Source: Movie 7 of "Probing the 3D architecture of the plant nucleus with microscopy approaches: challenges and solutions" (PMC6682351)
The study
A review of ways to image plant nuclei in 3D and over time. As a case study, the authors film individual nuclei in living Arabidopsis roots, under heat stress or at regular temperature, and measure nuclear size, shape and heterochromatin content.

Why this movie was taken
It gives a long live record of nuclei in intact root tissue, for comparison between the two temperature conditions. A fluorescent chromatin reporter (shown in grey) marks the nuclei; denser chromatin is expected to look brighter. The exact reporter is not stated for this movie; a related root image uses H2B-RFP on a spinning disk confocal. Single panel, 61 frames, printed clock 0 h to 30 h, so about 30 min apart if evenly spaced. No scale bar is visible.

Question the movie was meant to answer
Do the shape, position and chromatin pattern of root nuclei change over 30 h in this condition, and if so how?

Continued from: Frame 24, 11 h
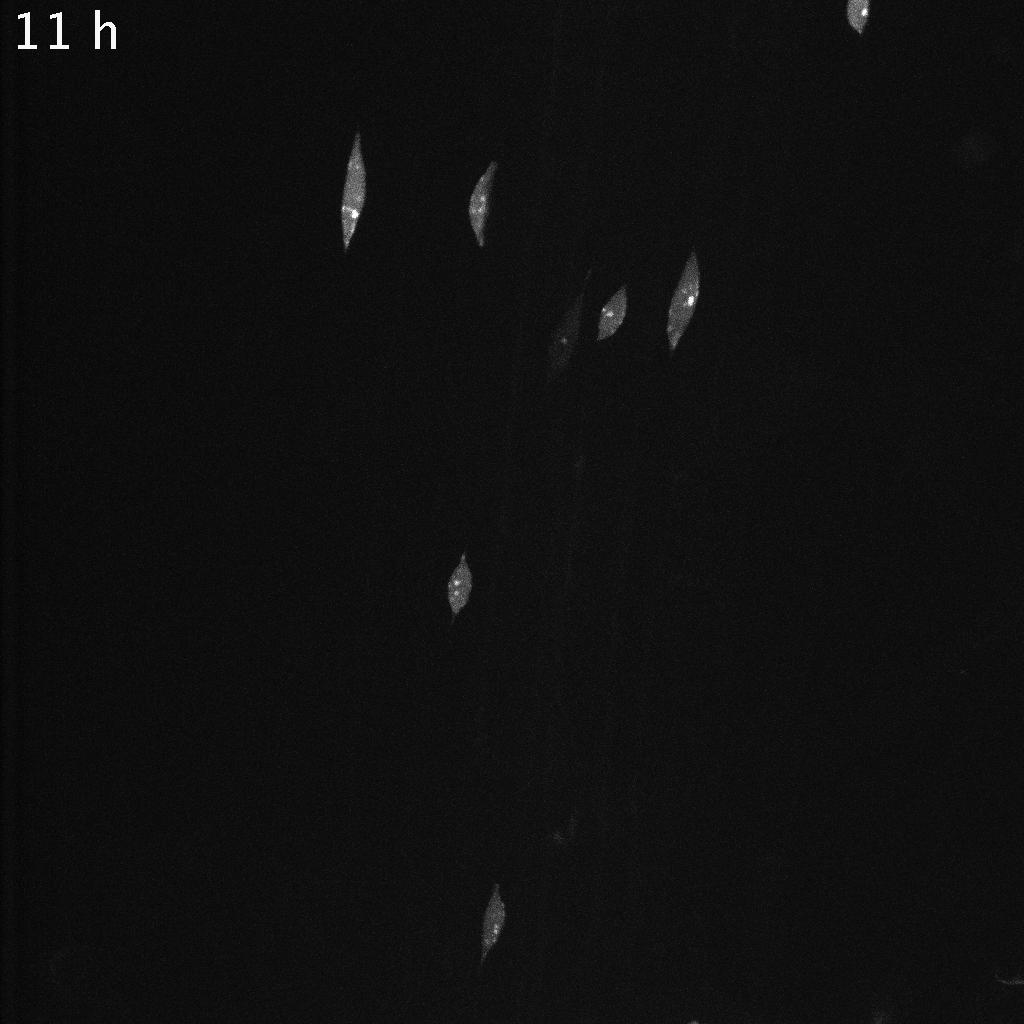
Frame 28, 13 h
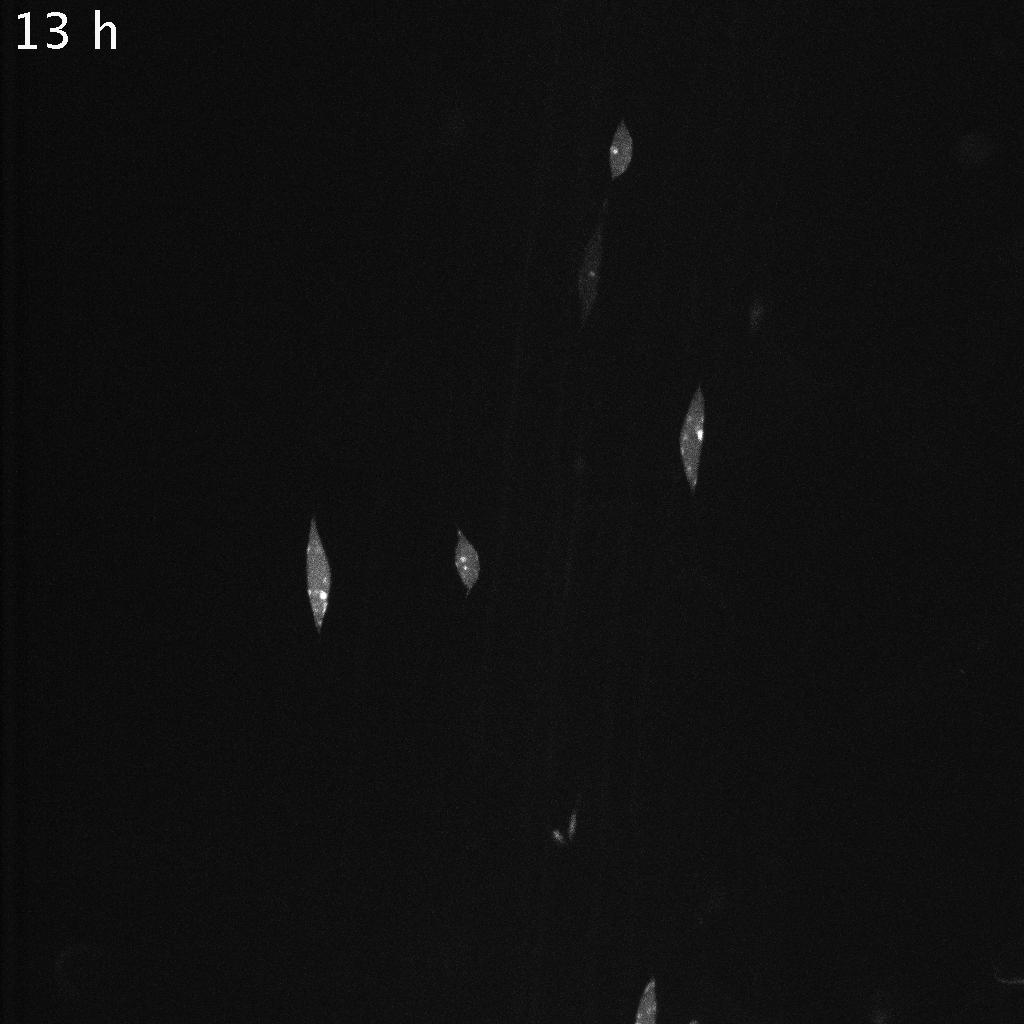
Cells still shuttle their nuclei independently, and some runs are long. The nucleus at the upper right descended about three and a half lengths, then more than four in the next half hour or so, making the earlier fast-run match to the compact right nucleus more plausible. It then vanished; a faint blur in that area might be it, deeper. The right spindle climbed about one length, then descended at an increasing rate. The two-focus nucleus barely moved.

The short and dim nuclei shared an up, up, down, up sequence by unequal distances. Neighbouring cells may briefly coordinate streaming, but two nuclei cannot exclude chance.

The tailed nucleus descended, shortened and brightened, its hook passing from upper to lower tip, consistent with shifting local pull, probably by actin and myosin XI-i. It then disappeared, probably leaving the imaged depth. The left spindle was lost too, but returned over three lengths lower, its brightest chromocenter still near its lower end, so heterochromatin layout outlasts these excursions.

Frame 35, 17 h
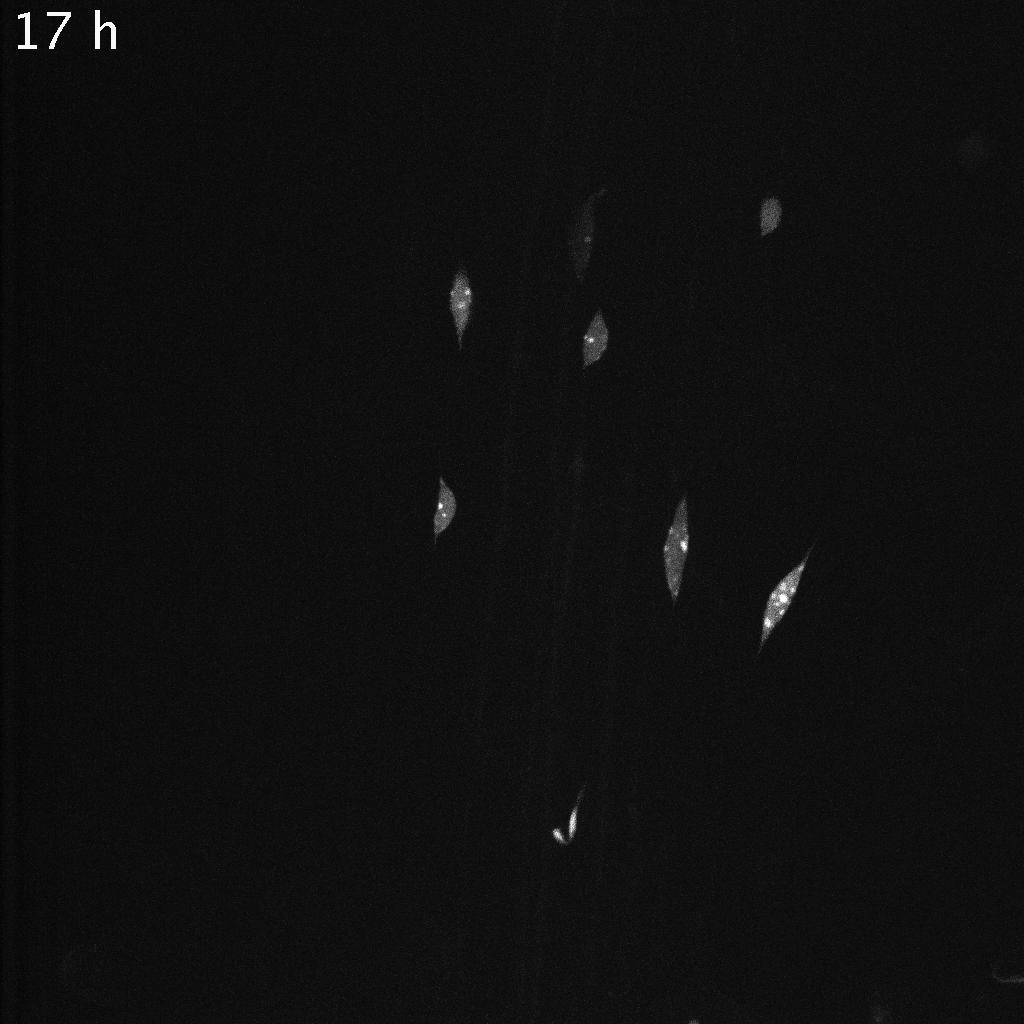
Nuclei keep shuttling along their cells at speeds that switch between rest and fast runs. The right spindle slips down, climbs about three lengths within roughly half an hour and creeps a little higher, then descends more than four over about two hours, with one climb back on the way; its bright focus ends on its usual flank. The dim spindle drops more than three lengths and returns. The two-focus nucleus rests for about two hours, then rises about one length and bulges on one side, perhaps pressed between vacuole and wall. The left spindle climbs about three lengths, then about two more to the field's edge within the next half hour or so, and is lost there.

The tailed nucleus probably returns at upper left: rounded, dim and bent, then stretched obliquely and finally a shorter axial spindle. Local tension, probably from actin and myosin XI-i, still explains this reversible reshaping. A second bright, multi-focus nucleus with drawn-out tips appears at right while the first is visible, so identification of the tailed nucleus after gaps is less certain. Both keep discrete chromocenters; no lasting heterochromatin dispersal is evident. A tiny hooked body in the lower half brightens about fourfold in place and peaks near 16 h; it could be a degenerating nucleus or debris.

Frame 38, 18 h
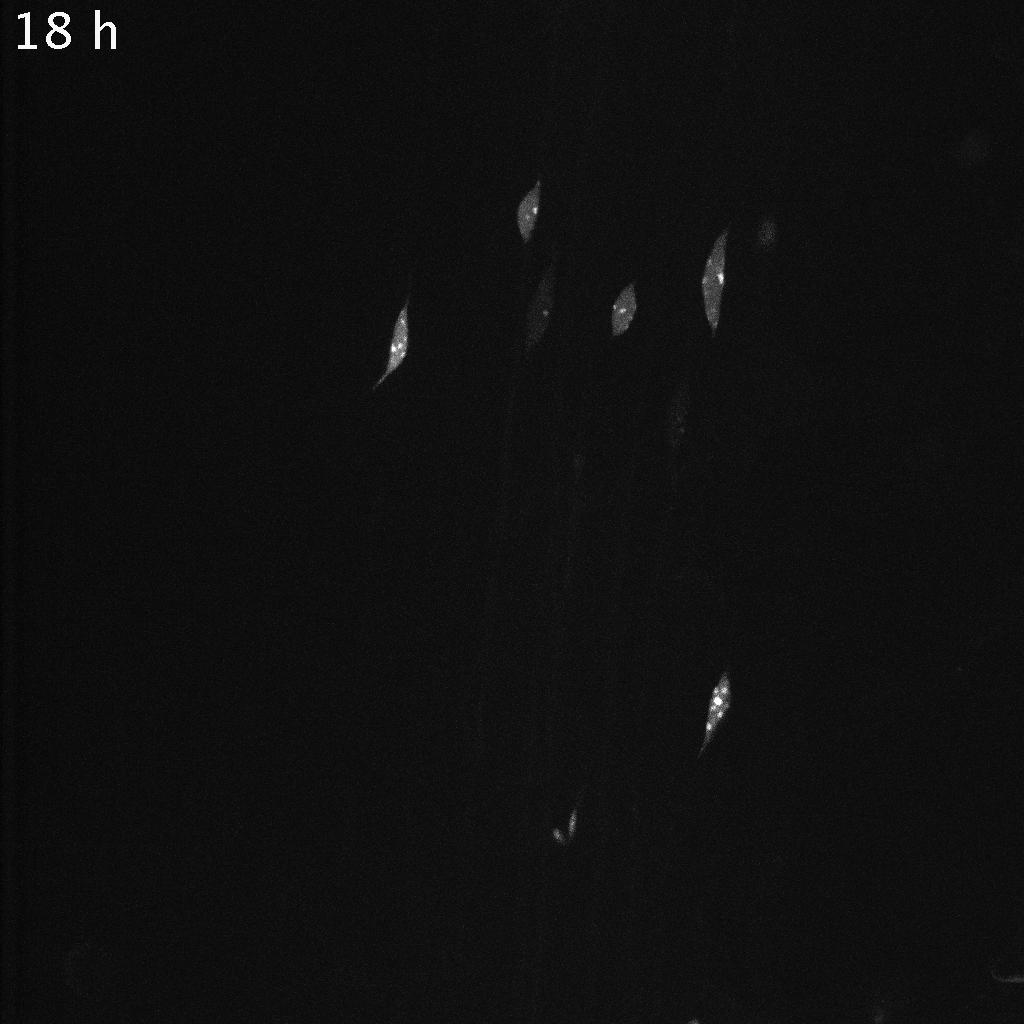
Fast runs, reversals and reshaping continue over about an hour and a half. The short nucleus climbs nearly three lengths, then gives back more than two. The right spindle rises, sinks, then climbs about three lengths within roughly half an hour, its bright focus still on the same flank.

The second bright multi-focus nucleus advances and returns along one oblique line, parallel to its own long axis. It is probably pulled along a slanting cytoplasmic strand or a differently oriented cell. It shortens as it descends, then partly re-extends, so tension-dependent shape is not unique to the tailed nucleus. That nucleus dims and rounds, then reappears to one side, brighter and stretched. Both keep discrete chromocenters.

The two-focus nucleus climbs about one length, then probably drops more than three and climbs about seven, each within roughly half an hour. The match rests on its brighter focus staying above the dimmer one along the same cell line; that focus has crossed to the other flank, as rolling would give. The tiny hooked body stays fixed and fades.

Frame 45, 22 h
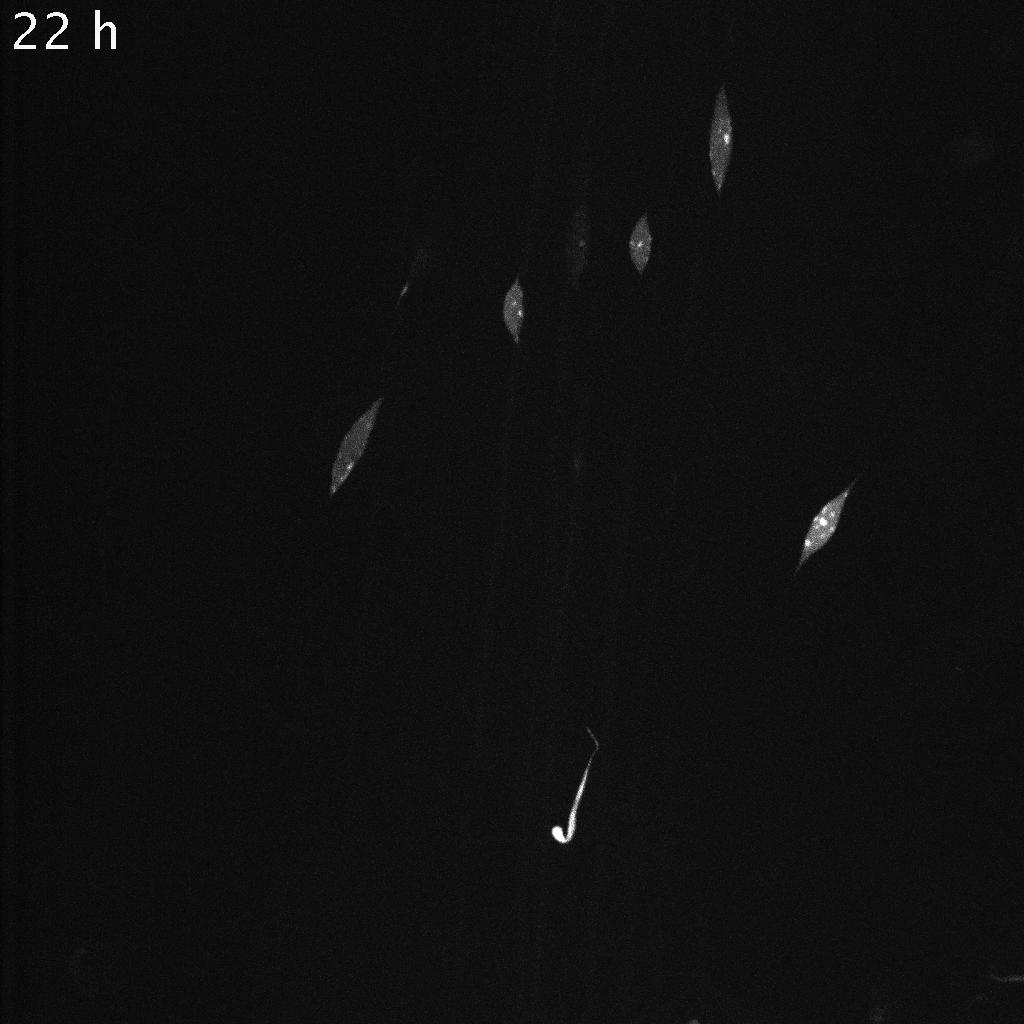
The two-focus nucleus makes its fastest excursions and probably turns end over end again. It drops more than three lengths within half an hour, pauses, then shoots up about four and appears as a small, nearly round body. Half an hour later it is back down and spindle-shaped, but its brighter focus now lies below the dimmer one, the order seen before its turn near 5 h. The rounded view could be a nucleus caught end-on during the turn. The short nucleus meanwhile shifts by less than two lengths at a time.

The right spindle rises about two and a half lengths, vanishes and returns with its focus on the same flank. The second multi-focus nucleus runs up its oblique line, fades, runs down and fades again, then climbs back, its chromocenters still distinct. The tailed nucleus shortens, rounds and re-extends, then leaves only a sliver, probably by changing depth. The left spindle has returned, overlapping it without obvious obstruction, as expected in different cells.

The hooked body, after fading, within about half an hour becomes the brightest object in view, more than doubles in length and gains a thin, kinked upper thread. Its hook stays fixed, and no foci are resolved. It may be a strongly stretched, trapped nucleus, a degenerating one with condensed chromatin, or debris; entry into the imaged depth could contribute. Other nuclei do not brighten likewise.

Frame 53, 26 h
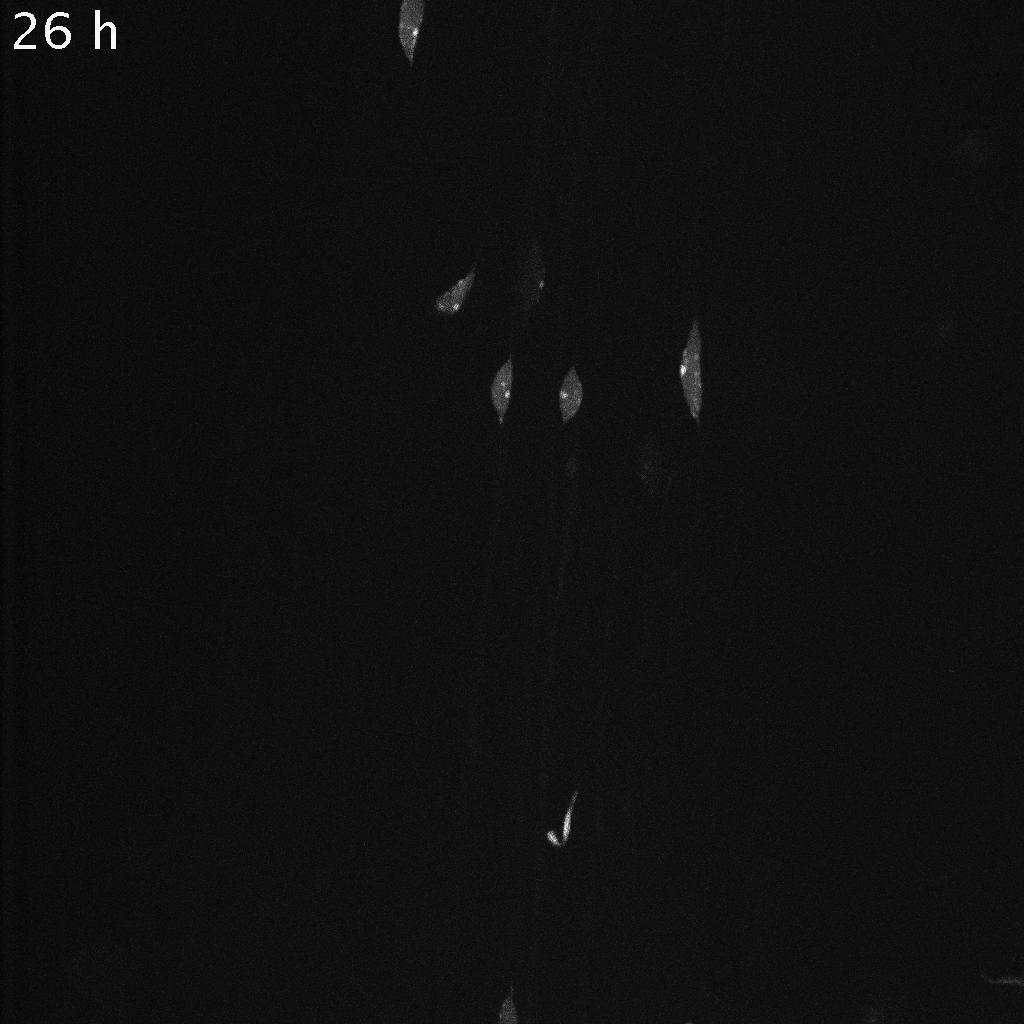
The hooked body dims while cells around it keep shuttling their nuclei. It stays in place, loses its upper thread by about 24 h, then shortens to roughly half its length. Nearby nuclei keep their signal, so general bleaching is unlikely. A degenerating, immobile nucleus fits, but drift out of the imaged depth or debris remains possible.

The left spindle has probably climbed more than three and a half lengths within an hour, then stayed near the top edge. The right spindle descends, returns and descends again; its bright focus passes to the other flank, back toward the middle and out again without shifting along the nucleus, clear support for rolling rather than chromatin rearrangement. The short nucleus ends with a fast descent of over two lengths. The two-focus nucleus drops more than five lengths in about an hour and rests; its pattern, brighter focus still lowermost, then reappears about seven lengths higher, probably after another fast run.

The second multi-focus nucleus advances obliquely and leaves past the side of the field. A narrow, blurred nucleus that moves down and sideways, then brightens into a stretched form, is probably the tailed nucleus re-entering the imaged depth; it fades again and reappears as a bent teardrop. Chromocenters stay discrete in both.

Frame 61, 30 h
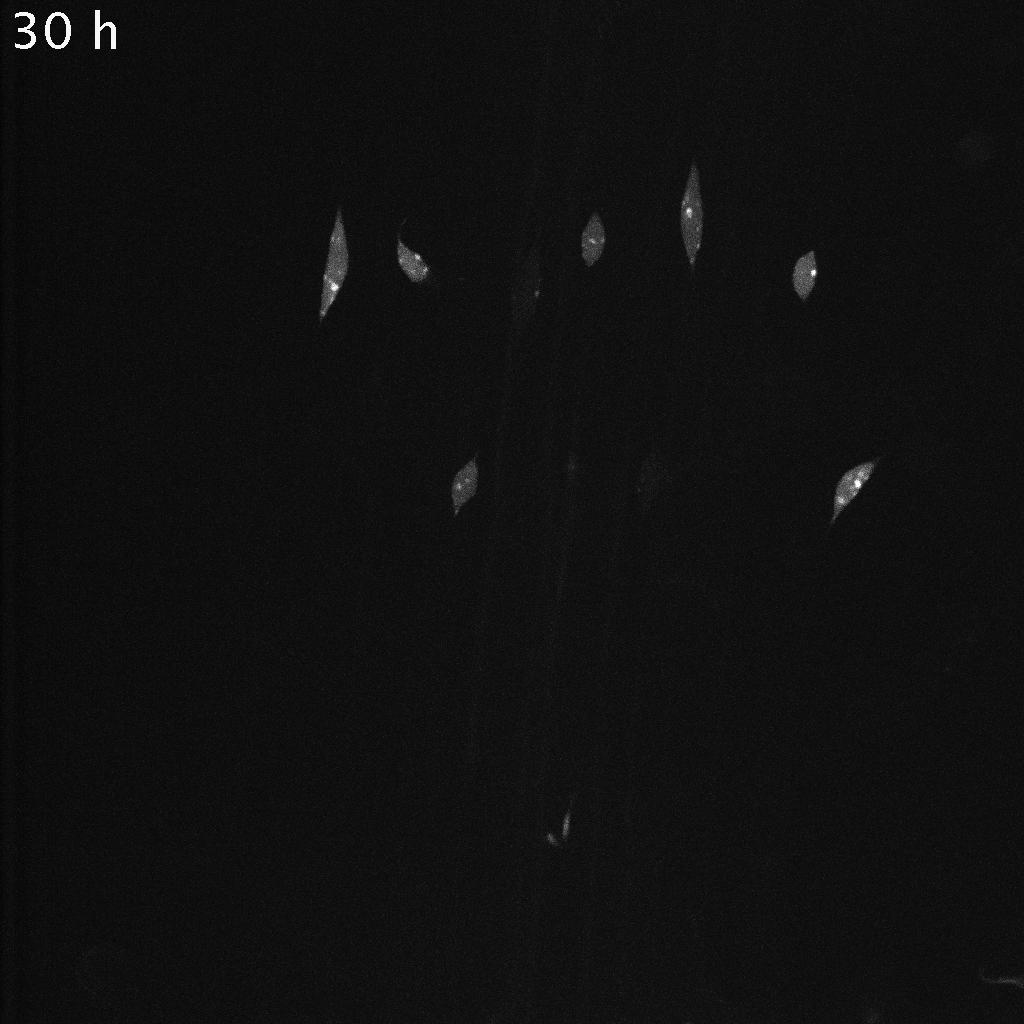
Cells end the recording still shuttling and reshaping their nuclei, with no sign of rest or lasting chromatin change. The short nucleus climbs about five lengths in an hour, drops back nearly as far, then swings up and down by almost four more, each swing within half an hour or so, and ends rising. The left spindle descends about four lengths within half an hour, climbs back and finally runs down about two, its brightest chromocenter still near the lower end. The second multi-focus nucleus runs down its oblique path by about seven lengths in roughly half an hour, climbs again and ends midway. The compact right nucleus is back with its single bright focus, rounds briefly and regains its shape.

The tailed nucleus stretches crosswise, then curls into a compact crescent within roughly half an hour, re-extends obliquely and ends as a teardrop with a thread. Shifting local tension, probably from actin and myosin XI-i, remains the best explanation.

The hooked body almost vanishes, then partly brightens in place, so its earlier dimming was not secure evidence of decay; depth changes probably contribute.

Over 30 h, nuclear shape and position vary reversibly, while chromocenters generally stay compact. Most nuclei dim by about a third between their foci, probably through bleaching.

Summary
Living Arabidopsis root cells move their nuclei back and forth for the whole 30 h while keeping chromatin organisation largely intact. Nuclei run along the presumed root axis, pause and reverse, often covering several of their own lengths, up to about seven, within about half an hour. Neighbours mostly act independently, and shared directions (around 6, 8 and 11 h) are brief and unequal. In other work myosin XI-i, tied to the nuclear envelope through WIT and WIP proteins, links plant nuclei to actin (PMC4019843, PMC3982112), and Arabidopsis root nuclei change shape as they migrate (PMC8222917); streaming may contribute, and none of this is labelled here.

Most nuclei keep their basic shape: the left and right spindles have nearly the same length at 0, 4, 8, 13 and 30 h. The tailed nucleus instead bends, rounds at about 9 h, re-extends by 10 h and repeats this later, probably as local tension changes. A second multi-focus nucleus, seen from about 16 h, travels obliquely and also shortens. Foci, probably chromocenters, stay compact; apparent shifts mostly fit rolling, turning or depth changes. No division is seen.

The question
The movie answers largely. Position clearly changes: compare the left spindle at 0, 4, 8, 13 and 30 h. Shape changes strongly but reversibly in some nuclei, best shown by the tailed one between 8 and 10 h, and little in the spindles. The chromatin pattern shows no lasting change: the left spindle's brightest focus stays near its lower end whenever it is well seen, and the right spindle's stays at the same place along the nucleus while crossing from one flank to the other, probably by rolling.

The companion Movie 6, with the same clock and frame number, looks very different. Its nuclei start elongated, round up within about 10 h and nearly stop moving after about 15 h, whereas here they stay elongated and mobile to the end. That contrast fits this movie being the regular-temperature control and Movie 6 the heat-stressed root, although neither label says so, and it is one root each.

Small changes in heterochromatin content or volume cannot be judged: the signal between foci fades by about a third, the brightest foci are close to saturation, and there is no 3D measurement. Some identities, especially of the tailed nucleus, are uncertain after gaps.

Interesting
1. Multi-focus nuclei with drawn-out tips deform far more than the spindles. They could belong to another cell type, or have a softer envelope or stronger pulling. The difference is fairly clear, its cause speculative. Test with cell-type and actin markers, latrunculin, and myosin xi-i or crwn mutants.

2. The left and right spindles keep their polarity through 30 h of runs and reversals, whereas the two-focus nucleus probably turns end over end twice: the order of its foci reverses near 5 h, holds for about 15 h, and reverses back near 20 h around a moment when it looks nearly round. Large spindles may be held in orientation by narrow cytoplasm or attachments at both ends, while a shorter nucleus can turn. I am fairly confident of the polarity and moderately of the turns. Test by faster 3D tracking with membrane and actin labels.

3. The hooked body, faintly visible by about 10 h, looks similar at 13 and 30 h in nearly the same place. Between these it brightens to a peak near 16 h, fades, jumps about sevenfold near 22 h, fades almost completely by 28 h and begins to return. That weakens steady degeneration; it could be a trapped nucleus, a fragmented one, or debris moving through focus. Confidence in its identity is low. Test with z-stacks, envelope and wall markers, DNA stain and a viability dye.

